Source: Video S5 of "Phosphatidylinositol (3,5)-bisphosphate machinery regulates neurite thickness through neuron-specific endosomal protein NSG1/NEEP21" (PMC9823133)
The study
The authors ask how the signalling lipid PtdIns(3,5)P2, made by the kinase PIKfyve, affects neurite shape and the traffic of NSG1, a neuron-specific endosomal membrane protein. They use cultured neurons and CAD cells, a neuronal cell line that grows neurites when serum is withdrawn.

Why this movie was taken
It is the DMSO (solvent) control of a set of three; the other two use the PIKfyve inhibitors YM201636 and apilimod. A live CAD cell expresses mCherry-NSG1 (red) and GFP-EEA1 (green, a marker of early endosomes) after 24 h of differentiation. Overlap of the two appears yellow. Single panel, confocal microscope, one frame per 30 s, printed clock 00:00 to 05:00 (min:s); frames are repeated in the file. Scale bar 5 µm.

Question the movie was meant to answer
Without PIKfyve inhibitor, where are the NSG1 and EEA1 signals in the cell, how do they move, and how much do they overlap?

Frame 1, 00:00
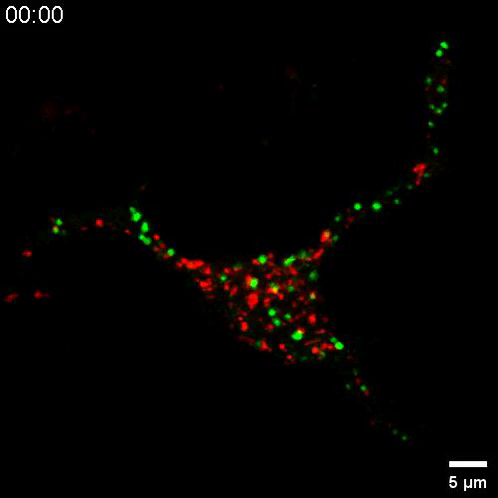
This differentiated CAD cell sorts membrane proteins through endosomes in its cell body and three visible neurites. EEA1 is a tether that, from other work, docks on early endosomes by binding Rab5 and PtdIns3P, the lipid PIKfyve converts to PtdIns(3,5)P2. NSG1 does not reside there: in hippocampal neurons it passes quickly from the surface through early and late endosomes to lysosomes, with a half-life under two hours (PMC5585371). With only DMSO present, PIKfyve should be active, so this cell sets the baseline for asking whether NSG1 leaves EEA1 compartments when the lipid supply is normal.

At the start, the two proteins mostly occupy separate carriers. NSG1 crowds the cell body in many small, irregular, sometimes elongated compartments and collects where neurites emerge, with scattered carriers farther out. EEA1 marks fewer, rounder endosomes, up to about 1 µm across, in the cell body and along the neurites, including near the tip of the longest one. A few compartments carry both signals, and several EEA1 endosomes have NSG1 pressed against one side. That could be cargo in a subdomain, a budding carrier or simply a neighbour at this resolution. No swollen, ring-like endosomes are evident. A separate process below the end of the neurite opposite the longest one carries NSG1 without visible EEA1 and probably belongs to another cell. Movement cannot be judged from one frame.

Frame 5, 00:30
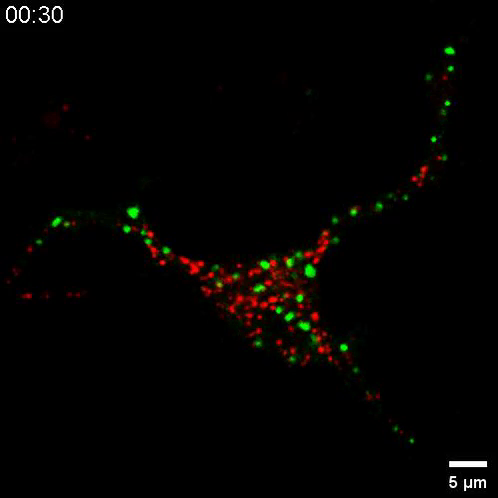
The cell is remodelling its endosomes quickly while keeping their overall layout. In the cell body, NSG1 compartments have rearranged so much in 30 s that most cannot be matched one to one. The large central NSG1 patch is gone and smaller puncta occupy the area, and the clump at the bend of the longest neurite is now several separate spots. Carriers may have dispersed or divided, or moved out of the optical section.

EEA1 endosomes are steadier in the proximal part of that neurite, where several lie within about 1 µm of likely earlier positions. Elsewhere they change as much as NSG1 does. A structure of roughly 1.5 µm now sits in the neurite opposite, where two touching endosomes lay, and another at the edge of the cell body, where only dim signal was. EEA1 promotes homotypic fusion in other work, but clustering could explain the first and focus the second.

Overlap has roughly halved, to about 5% of the bright EEA1 area. Earlier double-labelled spots are gone or, at the base of the longest neurite, have lost much of both signals, while faint new ones appear. Brief contact or transit would do this, but so would separate compartments passing in a crowded cell body.

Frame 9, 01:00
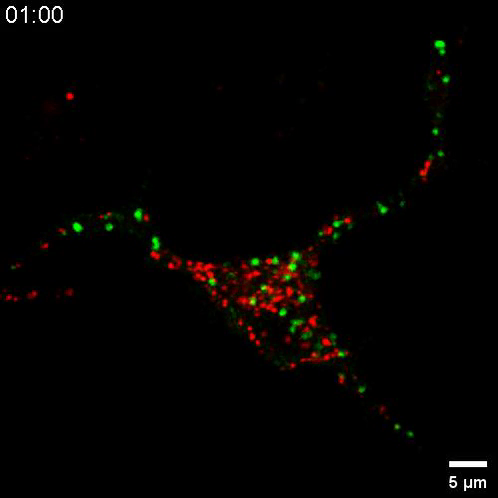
The cell redistributes NSG1 and EEA1 carriers about equally in this interval, and its NSG1 carriers now show a clear linear arrangement. At the base of the lower neurite, scattered NSG1 spots have given way to a row about 6 µm long, with an EEA1 endosome at its neurite end. This could be an endosomal tubule or separate carriers lined up on a microtubule, which these images cannot distinguish. At the base of the longest neurite, the earlier NSG1 string has largely cleared and a mixed NSG1-EEA1 group lies slightly farther out, suggesting outward movement, though identities are uncertain. The NSG1 cluster at that neurite's bend persists and has become more compact.

Few EEA1 endosomes lie within 0.5 µm of an earlier one, so they are not simply a fixed scaffold that NSG1 moves past. The large EEA1 structure in the opposite neurite remains, whereas only dim signal marks the site of the one at the cell-body edge. That site was also dim at the start, so movement in and out of focus is the likeliest reason. A few cell-body endosomes carry both signals, but most stay separate or merely touch.

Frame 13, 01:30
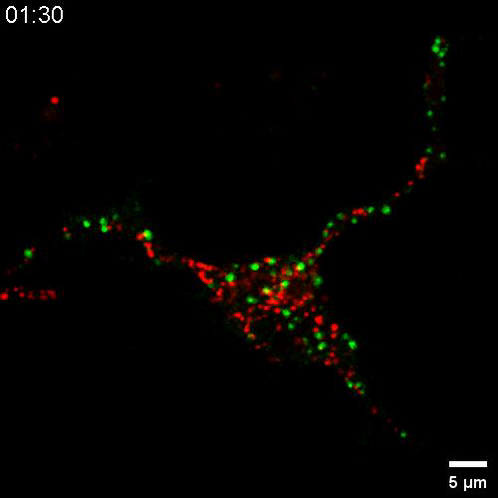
The cell keeps its NSG1 carriers in linear but short-lived arrays. The row at the base of the lower neurite has broken up into separate puncta, while NSG1 at the mouth of the opposite neurite has drawn into elongated streaks. Transient tubules or carriers sharing microtubule tracks could both do this. In the longest neurite, carriers of both kinds now refill the cleared base and string out along the shaft, though their direction is uncertain. The NSG1 cluster at its bend again stays put.

Several EEA1 endosomes along the upper edge and centre of the cell body moved less than about 1 µm. At the longest neurite's tip, one large EEA1 structure now resolves into several small endosomes, suggesting that at least this one was a cluster rather than a single fused compartment.

Overlap remains limited. One NSG1-EEA1 pair at the upper edge and probably one central double-labelled endosome persist, so some associations may outlast 30 s, although NSG1 is dense enough there for a new neighbour to replace the old one unnoticed. In the outer part of the opposite neurite, where carriers are sparse, a bright EEA1 endosome has NSG1 spots within about 1 µm.

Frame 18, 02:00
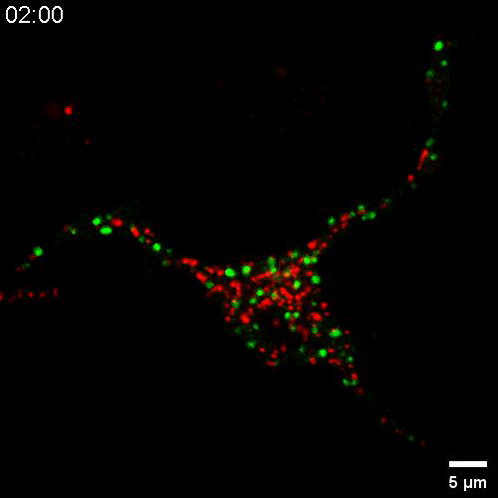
The cell's NSG1 carriers keep extending and breaking up, while EEA1 endosomes hold their size and shift modestly. The streaks at the mouth of the opposite neurite have split into short pieces. A new NSG1 line about 2.5 µm long in the upper cell body ends against an EEA1 endosome, and the cluster at the longest neurite's bend has narrowed into a rod about 3 µm long. An endosomal tubule could explain either structure, but so could aligned carriers.

In the opposite neurite, several EEA1 endosomes now lie 1–2 µm nearer the cell body while an NSG1 spot between them stays put. The outermost moved about 1.3 µm and still has an NSG1 spot within 1 µm, in a stretch with few other carriers, so the two may be travelling together. If these are the same endosomes, this is probably microtubule transport by dynein, which drives most long inward runs of early endosomes in other cells (PMC3167862). The tip endosomes of the longest neurite have become one compact spot again, so tight regrouping, fusion or focus are all possible.

Contacts keep turning over. The upper-edge EEA1 endosome remains but its lateral NSG1 partner is gone, while the central double-labelled endosome may persist, slightly displaced.

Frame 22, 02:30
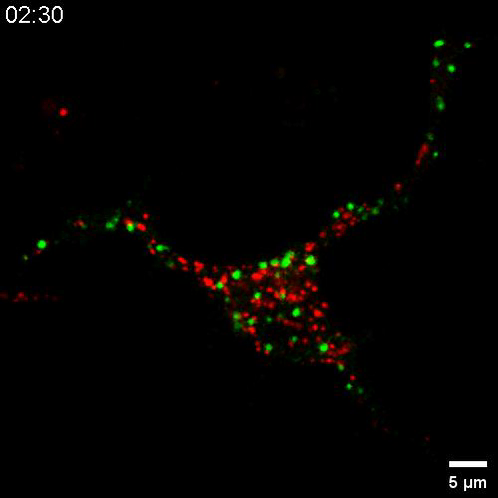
The cell's EEA1 endosomes are now gathering more closely while its NSG1 carriers break from lines into puncta. Along the upper edge of the cell body, EEA1 signal has drawn into a cluster about 2.5 µm long. Just beside it, and again near the centre, what were two adjacent EEA1 endosomes now look like one larger spot. Near the centre the single spot carries about the EEA1 signal of the previous two, as expected if EEA1-mediated tethering or fusion joined them rather than one leaving focus. Overlap in depth would look the same.

The upper NSG1 line and most of the branched and hooked NSG1 structures have shortened into puncta or disappeared, some leaving a dim haze, so part of this loss is probably movement out of focus. The rod at the longest neurite's bend survives unchanged in length and width, making a tubule or a stalled carrier group more likely there than a chance alignment. At that neurite's tip, an EEA1 endosome now sits about 4 µm to one side of the others, so the tip probably spreads or branches there.

NSG1 is nearly absent from the new EEA1 cluster. The central double-labelled endosome may persist, displaced by about 1 µm, and a new NSG1–EEA1 contact has formed in the opposite neurite.

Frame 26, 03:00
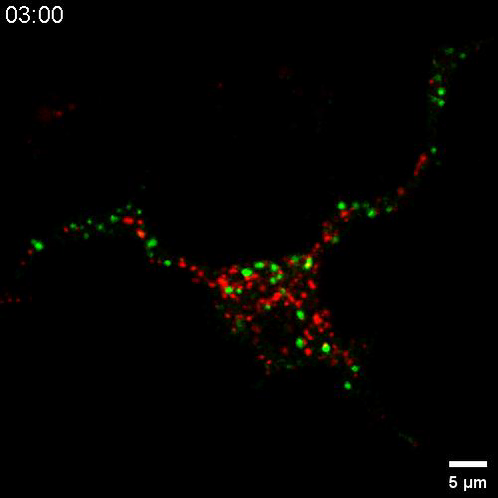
The cell draws EEA1 endosomes back from the tip of its longest neurite. The bright endosomes at the very end are gone, leaving faint ones, while others now lie roughly 3–7 µm nearer the cell body. Inward transport could do this, but the end of the neurite also changes outline, so withdrawal or tilting out of focus may contribute.

In the cell body, the 2.5 µm EEA1 cluster at the upper edge has given way to several distinct endosomes, so there brief tethering or overlap in depth is likelier than fusion. The two neighbouring pairs that became single spots have instead stayed single, with most of their EEA1 signal, so fusion remains possible for them.

NSG1 has rearranged into a branched chain across the centre and a denser group where the opposite neurite begins. The lower part of the cell body opposite the longest neurite has lost bright signal from both markers, so focus or cell shape probably contributes. The NSG1 rod at the longest neurite's bend has kept its shape but lies about 1.3 µm nearer the cell body, as expected if it moves as a unit.

Two EEA1 endosomes that have barely moved, at the bases of the longest and lower neurites, now show clear NSG1 overlap on part of their area. NSG1 may occupy a subdomain, or a carrier may be docked or merely adjacent. Most NSG1 still lies outside EEA1 compartments.

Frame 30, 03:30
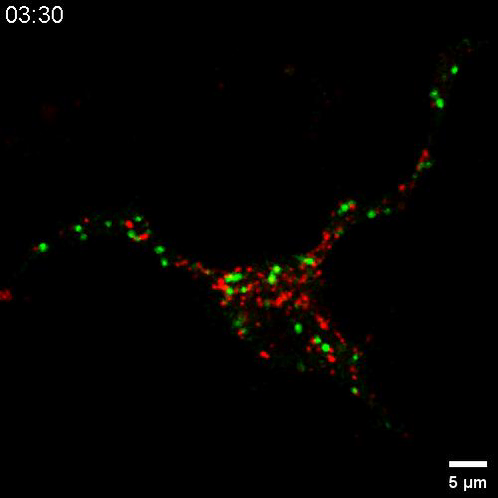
The cell changes which EEA1 endosomes touch NSG1 within one 30 s interval. At the base of the lower neurite, the EEA1 endosome that carried NSG1 has stayed in place and lost most of the overlap, with NSG1 now only touching its side. NSG1 may have left a subdomain, or a docked or passing carrier may have moved away. Meanwhile, an EEA1 endosome at the upper edge and one farther out in the lower neurite now show partial overlap.

EEA1 endosomes have regrouped into an elongated cluster about 2 µm long near the mouth of the opposite neurite, probably from the upper-edge endosomes nearby. Such repeated gathering and separation fits reversible tethering, though depth overlap remains possible. The central endosome that replaced a pair is still single after shifting nearly 2 µm, which suits a joined compartment better than two that happen to overlap.

NSG1 now forms a nearly continuous file into the longest neurite and a short line toward the lower one, as carriers or tubules along shared microtubules would. The rod at the longest neurite's bend keeps its length of about 3 µm, with EEA1 signal lying across its inner end, so it is stable while endosomes meet or pass it.

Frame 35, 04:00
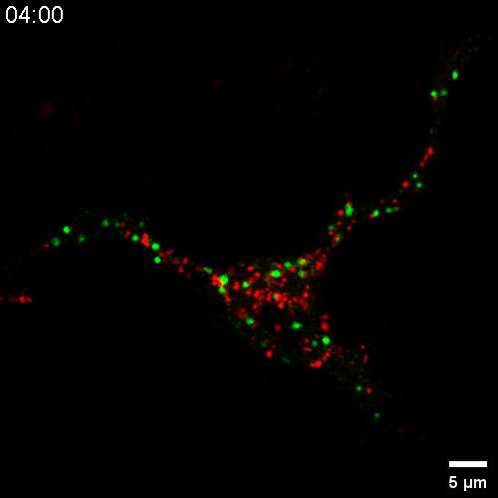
The cell's NSG1 carriers separate from EEA1 endosomes at some sites and meet them at others. In the lower neurite, the EEA1 endosome that carried NSG1 has barely moved, and an NSG1 spot now lies about 1.3 µm beyond it. That fits cargo release or undocking, though another carrier could have arrived. New partial overlap appears at the upper edge of the cell body.

The NSG1 rod at the longest neurite's bend keeps its length while the EEA1 endosomes that lay against it are now probably the ones 2–3 µm nearer the cell body, so the two were probably only neighbours.

The elongated EEA1 cluster has given way to a compact endosome beside NSG1 at the mouth of the opposite neurite, through tighter packing, fusion or depth overlap. Farther out, likely matches moved about 1.5–2 µm both inward and outward, suggesting bidirectional transport. The outermost bright EEA1 endosome is one of those displaced inward, and an NSG1 spot again lies within 1.5 µm of it. Since few other carriers are near, that is better evidence of a linked pair than a contact in the crowded cell body. The NSG1 file into the longest neurite now has a gap.

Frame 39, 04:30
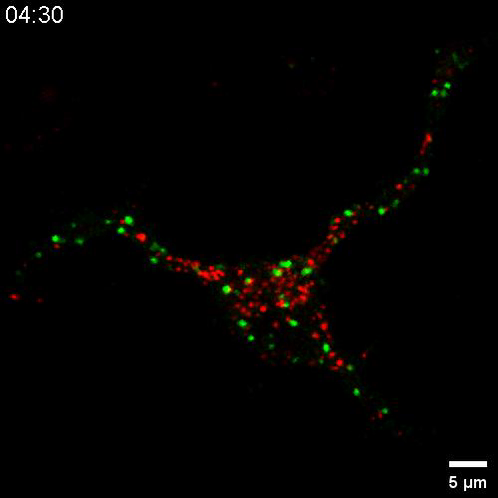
The cell keeps changing NSG1 contacts among EEA1 endosomes, many of which stay near their earlier places in this interval. An endosome in the upper cell body, next to the opposite neurite, has moved less than 1 µm and now overlaps NSG1 along one side, as does another at the upper edge, where the overlap seen at 04:00 is gone. At the mouth of the opposite neurite, the EEA1 pair has become one endosome lying clear of the NSG1 cluster, with a little NSG1 still on its flank. That fits undocking or cargo release, though the second endosome could have merged or left focus, and NSG1 is dense enough here for contacts to arise by chance.

NSG1 there now forms a crowded file about 7 µm long into the neurite, consistent with carriers loading onto shared microtubules. At the base of the lower neurite, the NSG1 row has become puncta lying farther outward.

The rod in the longest neurite has moved nearly 2 µm toward the tip, reversing its earlier inward shift. It keeps its length, width and brighter tip-facing end, which supports a single tubule or a tethered group driven by opposing motors.

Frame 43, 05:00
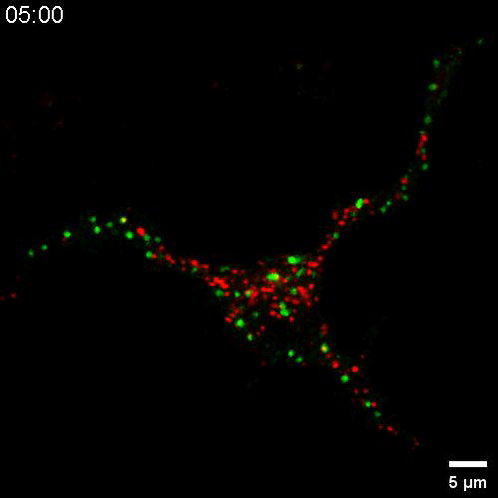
Over this last interval the cell again shifts NSG1 against EEA1 endosomes, and some neighbours stay together. The EEA1 endosome at the base of the lower neurite stayed within about 0.3 µm and now overlaps NSG1 at its centre. If it is the one that lost overlap at 03:30, it can receive cargo or meet carriers repeatedly. At the upper edge of the cell body, two endosomes separated from about 1.6 to 3.3 µm, and one kept NSG1 on its side, which could be attachment or a crowded neighbourhood. In the outer opposite neurite, the bright EEA1 endosome shifted about 1.7 µm inward with an NSG1 spot still within 1 µm, a stronger case for a linked pair because carriers are sparse there.

In the longest neurite, the EEA1 trio near the tip has spread both ways, with one likely member 3–4 µm closer to the cell body and another as far toward the tip. The NSG1 rod keeps its 3 µm length and bright tip-facing end, while a separate NSG1 spot and EEA1 endosomes now lie alongside. That supports one persistent tubule or a tightly held carrier group.

After five minutes, most NSG1 still lies outside EEA1 compartments, overlap is no greater than crowding predicts, and no endosome has visibly swollen. That is the baseline for PIKfyve inhibition.

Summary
This differentiated CAD cell carries NSG1 through endosomes in its cell body and three neurites, where PtdIns3P and Rab5 are known to recruit EEA1 to early endosomes. NSG1 occupied many small, irregular carriers from the start, while EEA1 marked fewer, rounder endosomes. Within 30 s most NSG1 carriers could no longer be matched. They then alternated between rows and puncta, with a row at the base of the lower neurite at 01:00 and a 7 µm file into the opposite neurite at 04:30. Shared microtubules or transient tubules could produce these. One NSG1 rod at the longest neurite's bend instead kept its shape from 02:00 to 05:00.

EEA1 endosomes kept their size but were not a fixed scaffold. Only about half had an EEA1 neighbour within 1 µm of their position 30 s later, and after 2.5 min matches were near chance. They gathered at the upper cell-body edge at 02:30 and dispersed by 03:00, whereas two nearby pairs became single spots that stayed single to at least 03:30, as fusion would produce. The longest neurite's tip lost its bright EEA1 endosomes between 02:30 and 03:00. No EEA1 endosome visibly swelled.

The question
Location is clear: NSG1 is densest in the cell body and neurite bases, while EEA1 endosomes are scattered through the body and far along the neurites (00:00, 05:00). Overlap is low. About 9% of the bright EEA1 area also holds bright NSG1 (5–11% per frame), the same as when NSG1 is displaced by about 1 µm. Contacts also last no longer than such displaced contacts, so most individual meetings, including those at 03:00–05:00, cannot be read as loading or release. Movement is only partly answered, because 30 s gaps prevent reliable tracking and one optical plane hides arrivals from above or below. NSG1 signal also fell by roughly a fifth, through bleaching or focus.

The companion inhibitor movies show the contrast. With YM201636 about half of the EEA1 area, and with apilimod over three quarters, lies within NSG1, whose compartments are visibly larger. That fits NSG1 being retained in EEA1 endosomes when PIKfyve is blocked, although each is a single field of different cells.

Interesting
First, in the sparse outer part of the opposite neurite, a bright EEA1 endosome had an NSG1 spot within 1.5 µm in every frame from 01:30 to 05:00, while it probably moved almost 6 µm inward in steps. The two may be tethered or travel on one track, which is a better candidate for association than the crowded cell body offers. Confidence is moderate; imaging every second would test it.

Second, the NSG1 rod at the longest neurite's bend stayed about 3 µm long and just under 1 µm wide for three minutes after condensing from a broader cluster. It shifted 1.3 µm inward (03:00) and nearly 2 µm outward (04:30), ending almost 4 µm nearer the tip than the original cluster. It may be one tubule or a tethered carrier group driven by opposing motors. I am confident that it persisted, but unsure of its structure. Super-resolution imaging, microtubule labelling and dynein or kinesin inhibition would help.

Third, EEA1 endosomes clustered at that neurite's tip until 02:30, then lay 3–7 µm farther back at 03:00 as the tip changed outline. They may be returning toward the cell body, though tip withdrawal or tilting could explain it. At 05:00 some had spread both ways. Confidence is low to moderate; a membrane marker, z-stacks and photoconverted EEA1 would distinguish these.

